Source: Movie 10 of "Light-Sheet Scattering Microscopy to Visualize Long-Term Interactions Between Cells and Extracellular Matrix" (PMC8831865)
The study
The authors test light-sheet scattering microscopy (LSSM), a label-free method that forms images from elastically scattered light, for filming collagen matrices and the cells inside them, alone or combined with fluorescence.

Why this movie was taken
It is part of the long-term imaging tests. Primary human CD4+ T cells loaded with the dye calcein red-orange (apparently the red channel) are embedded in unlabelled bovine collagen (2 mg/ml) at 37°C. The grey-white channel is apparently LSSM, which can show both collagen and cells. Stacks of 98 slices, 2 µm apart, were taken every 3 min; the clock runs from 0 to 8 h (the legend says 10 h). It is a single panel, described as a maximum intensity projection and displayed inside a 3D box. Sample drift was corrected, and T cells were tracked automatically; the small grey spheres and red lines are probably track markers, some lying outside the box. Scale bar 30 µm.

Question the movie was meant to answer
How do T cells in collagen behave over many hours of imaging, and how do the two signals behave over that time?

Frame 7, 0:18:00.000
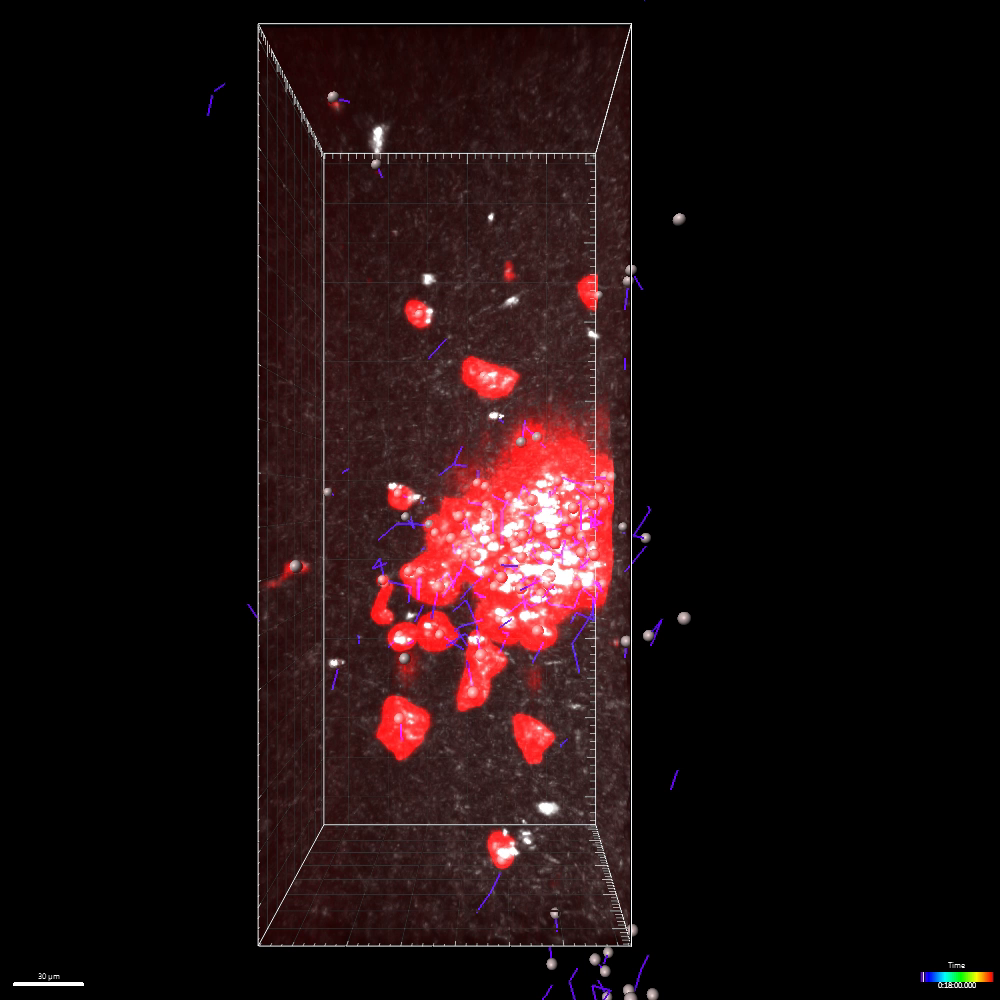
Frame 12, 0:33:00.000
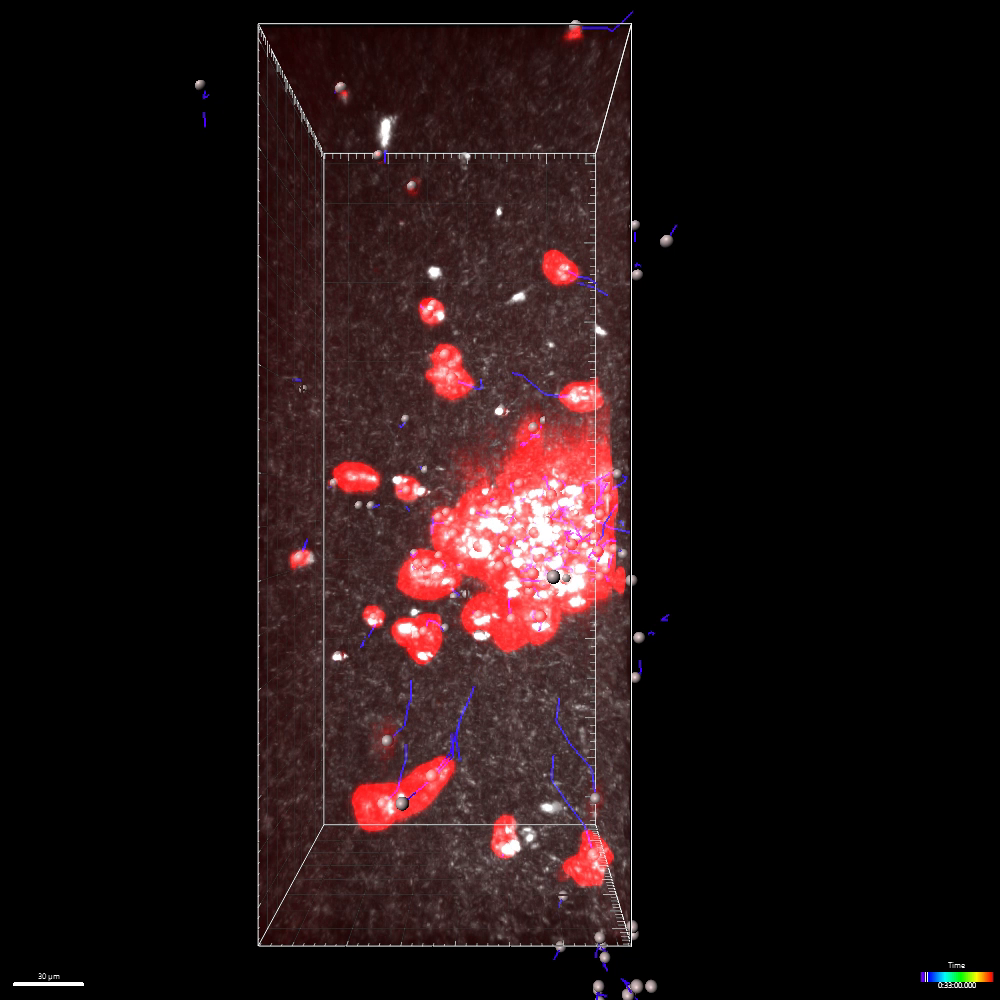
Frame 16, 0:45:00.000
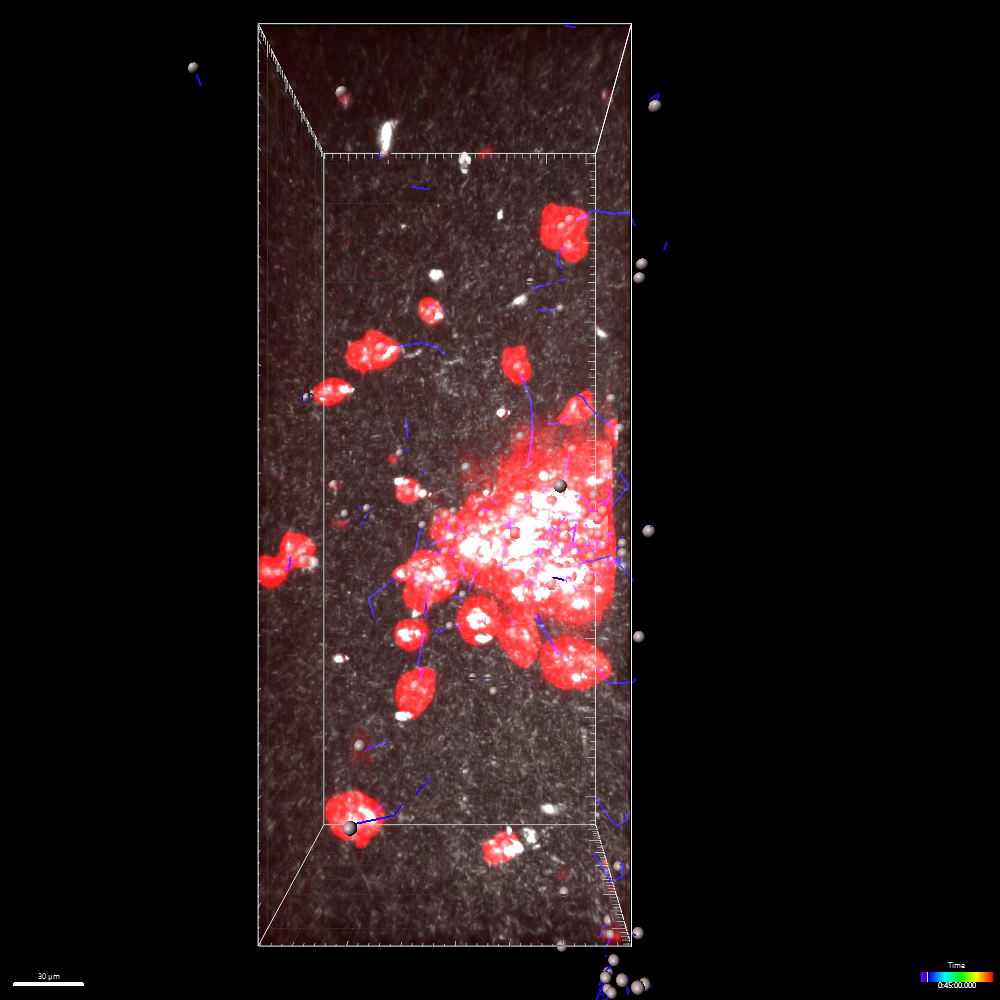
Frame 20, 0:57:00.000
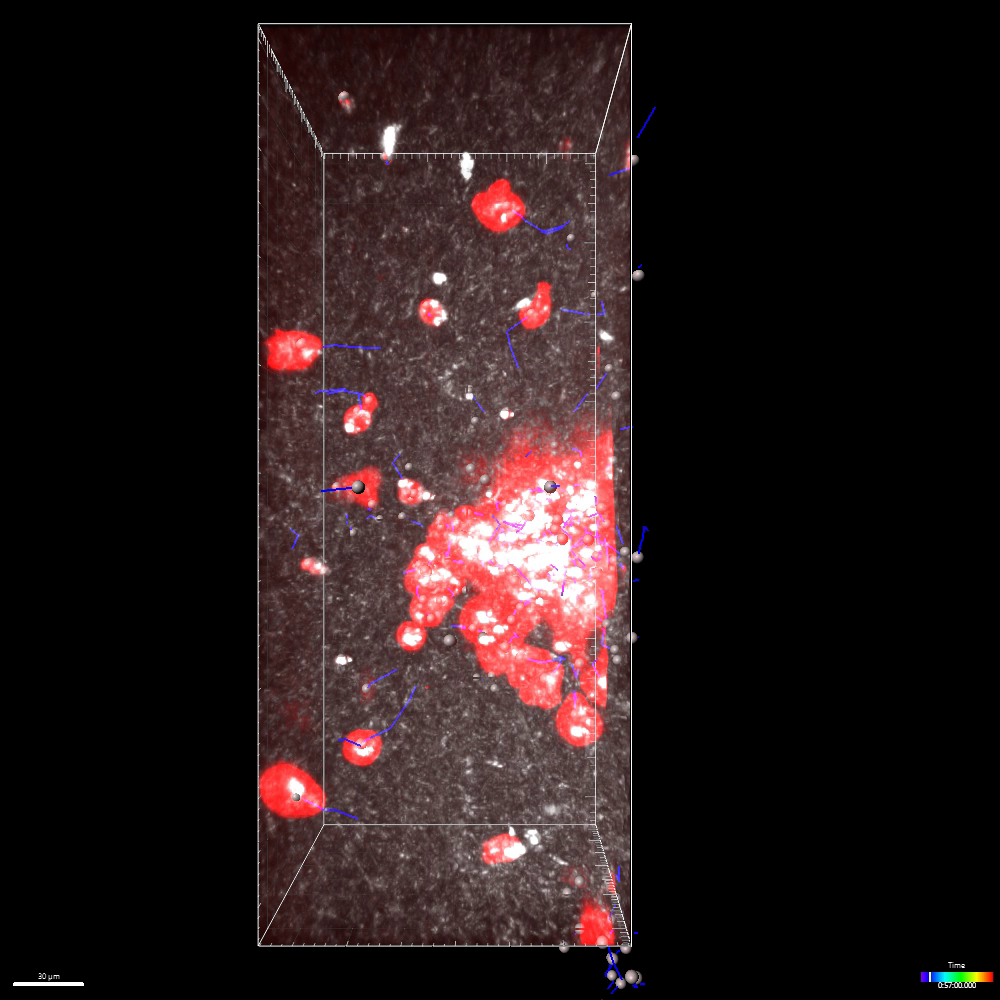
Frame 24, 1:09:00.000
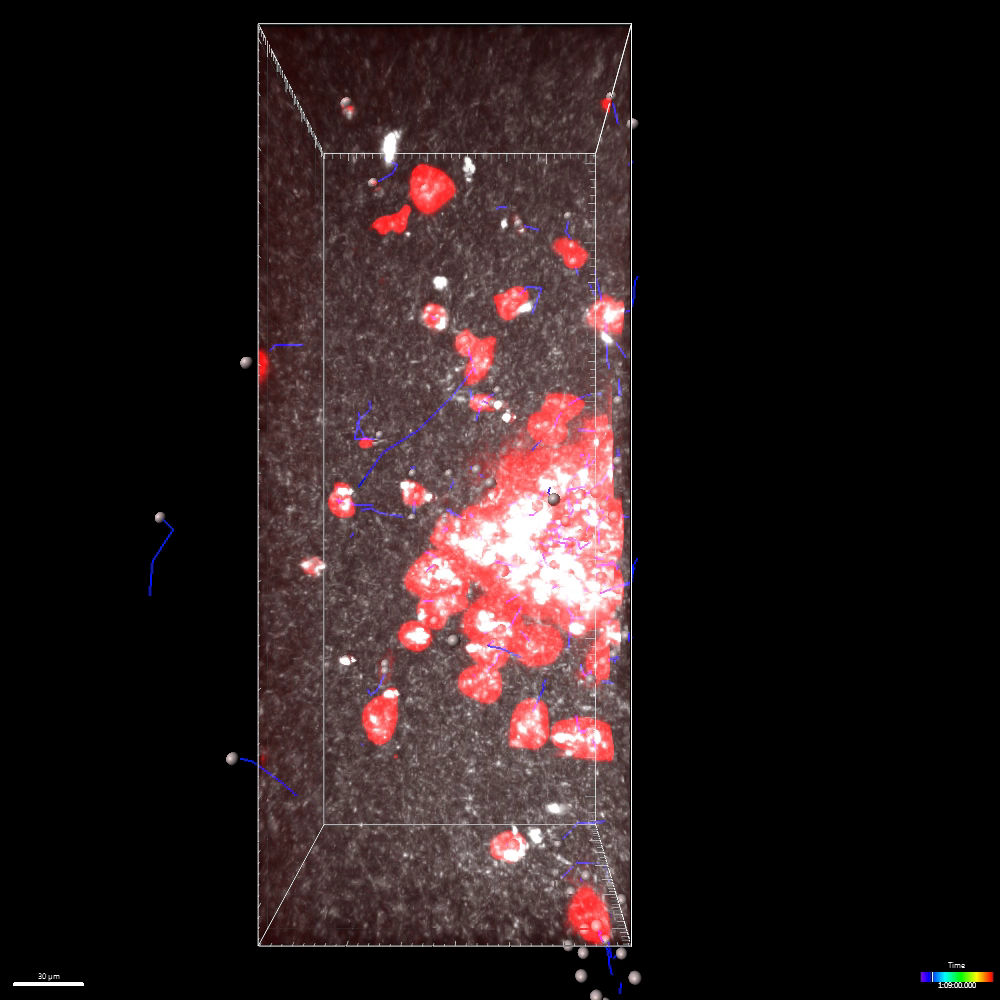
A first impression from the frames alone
Non-crawling scatter-rich cells appear to turn into compact calcein-free scatterers in place. Seen: both cells hold calcein in the first hour and barely move relative to their neighbouring scatterer. By roughly 2:42–3:03 each position holds a similarly sized bright body without clear calcein. The upper one stays compact beside its scatterer to at least about 6:50, moving only with the gel. Inference: these are better candidates for cells dying in place than the 3:24 mass rejected earlier, and they contrast with the dye-poor crawler. Scatter saturation could instead hide remaining dye.

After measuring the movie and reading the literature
Two parked T cells lose their red dye
Two T cells that stayed put in a collagen gel slowly lost their red dye while still scattering light strongly, one by about three hours and the other nearer five, but their scatter did not measurably shrink and the movie cannot show whether they died or only faded.

The claim is that two non-crawling T cells turn into compact calcein-free bodies in place, probably by dying. The tests that would settle it, a death dye and raw separate channels, are not available. The one shape test I could run went against it.

Both named cells do fade where they sit (2 of 2), but only one by the stated time (1 of 2). The upper cell lies beside a dye-free scatterer that serves as a gel landmark. Its red excess above background falls from 171 at frame 8 to 86 at frame 40, 44 at frame 48, 14 at frame 57 and about zero by frame 82. A red neighbour overlaps it at frames 49-56; a red cell comes in and a red, somewhat dimmer cell goes out, so a swap is unlikely. The pale body stays near its scatterer to about frame 138. The lower cell still has clear red at 3:03 and a pink rim until about 4:27-4:51; saturated scatter and debris exaggerate its whiteness.

Condensation is not shown. The upper footprint shrinks only when dye is counted. Scatter alone covers 198 +/- 84 px before the contact and 284 +/- 37 px after, with rms radius 8.9 +/- 0.7 and 8.4 +/- 0.2 px. The satellite fragment is seen by eye only.

Losing calcein need not mean death. The paper reports bleaching here; in Video 4 and Figure 3A the same dye fades in moving melanoma cells whose scatter persists. One dye-poor scatterer crawls past the upper body. Against uniform fading, three comparison cells stayed visibly red while followed. Yet two of them dimmed by about 34-43% within 60-72 min, and the third is more than half clipped in red, so its bleaching could be hidden. Their light exposure may also differ.

I therefore cannot tell death from fading. I put bleaching or leak at about 50% and death at about 40% for the upper cell, and about 60% and 30% for the lower. What is seen is dye loss in two parked cells; its cause is untested, and nothing is claimed for other cells.

The paper neither marks these bodies nor tests T-cell viability in the passages and figures read. Dye fading with persistent scatter is its own message, so little is new beyond the early timing in one cell.

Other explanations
1. Cell death in place (upper about 40%, lower about 30%): see best explanation. Dye loss with lasting arrest fits; absence of scatter shrinkage and the slow fade do not favour it.

2. Scatter saturation hiding dye (upper about 5%, lower about 10% as main cause). For: grey is added to red in the merged display, and it makes the lower cell look whiter than it is. Against, upper: unsaturated edge pixels also carry no red, while nearby cells on similar grey do.

3. Object swap during the f49-56 visit, upper cell only (about 5%). For: overlap in projection, and the leaver measured dimmer than the visitor. Against: a pale and a red body before, a pale and a red body after, and most fading came first.

4. The visitor strips dye or kills. One contact only, and excess was already 44 before it; untested, within the death share.

Support for fading without death: the paper reports strong bleaching; the median red excess of red objects falls from 204 (f8) to about 100 (f100), partly because rising grey caps it; Video 4's summed red excess falls 9411 to 1344 by 7:30 while its cells move; one scatter-rich, dye-poor cell crawls past at f57-72.

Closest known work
Nearest opened: PMC8831865, the source. Same: dye bleaching in this movie, and calcein fading with scatter kept in Fig. 3A. Left as new: only that 2 non-crawling T cells fade in place, one by about 3 h, earlier than the bleaching the text mentions.

PMC4619620 (opened, passages): calcein has high spontaneous release and can stay in apoptotic bodies. Same: calcein is an imperfect death marker. Differs: tumour targets with NK cells, no scatter.

PMC10948145 (opened, passages): apoptosis in live imaging recognised by shrinkage, condensation, blebbing and apoptotic bodies. Differs: fluorescent markers; measured shrinkage is absent here.

PMC8416057 (search result, not opened): human CTLs in collagen by light-sheet microscopy.

No title or opening found by the searches describes calcein-free scattering T-cell remnants; the search covered titles and abstracts only.

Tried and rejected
- My first reading, that the upper cell condensed, rested on a footprint that includes dye; a scatter-only measure did not support it, so death was lowered from 60% to 40%.
- A first tracker was on the wrong spot before about f55; restarted.
- Automatic tracking of other parked cells often jumped. Of 5 new candidate tracks shown as strips, 2 were kept by eye and 3 dropped (jumped or inside the clump); the strips' remaining two are the lower-left control and the lower cell again.
- The lower-left control is too clipped to exclude slow bleaching.
- Videos 7 and 11 do not test the claim.
- No repeated frames found; larger display jumps at f7 and f41.

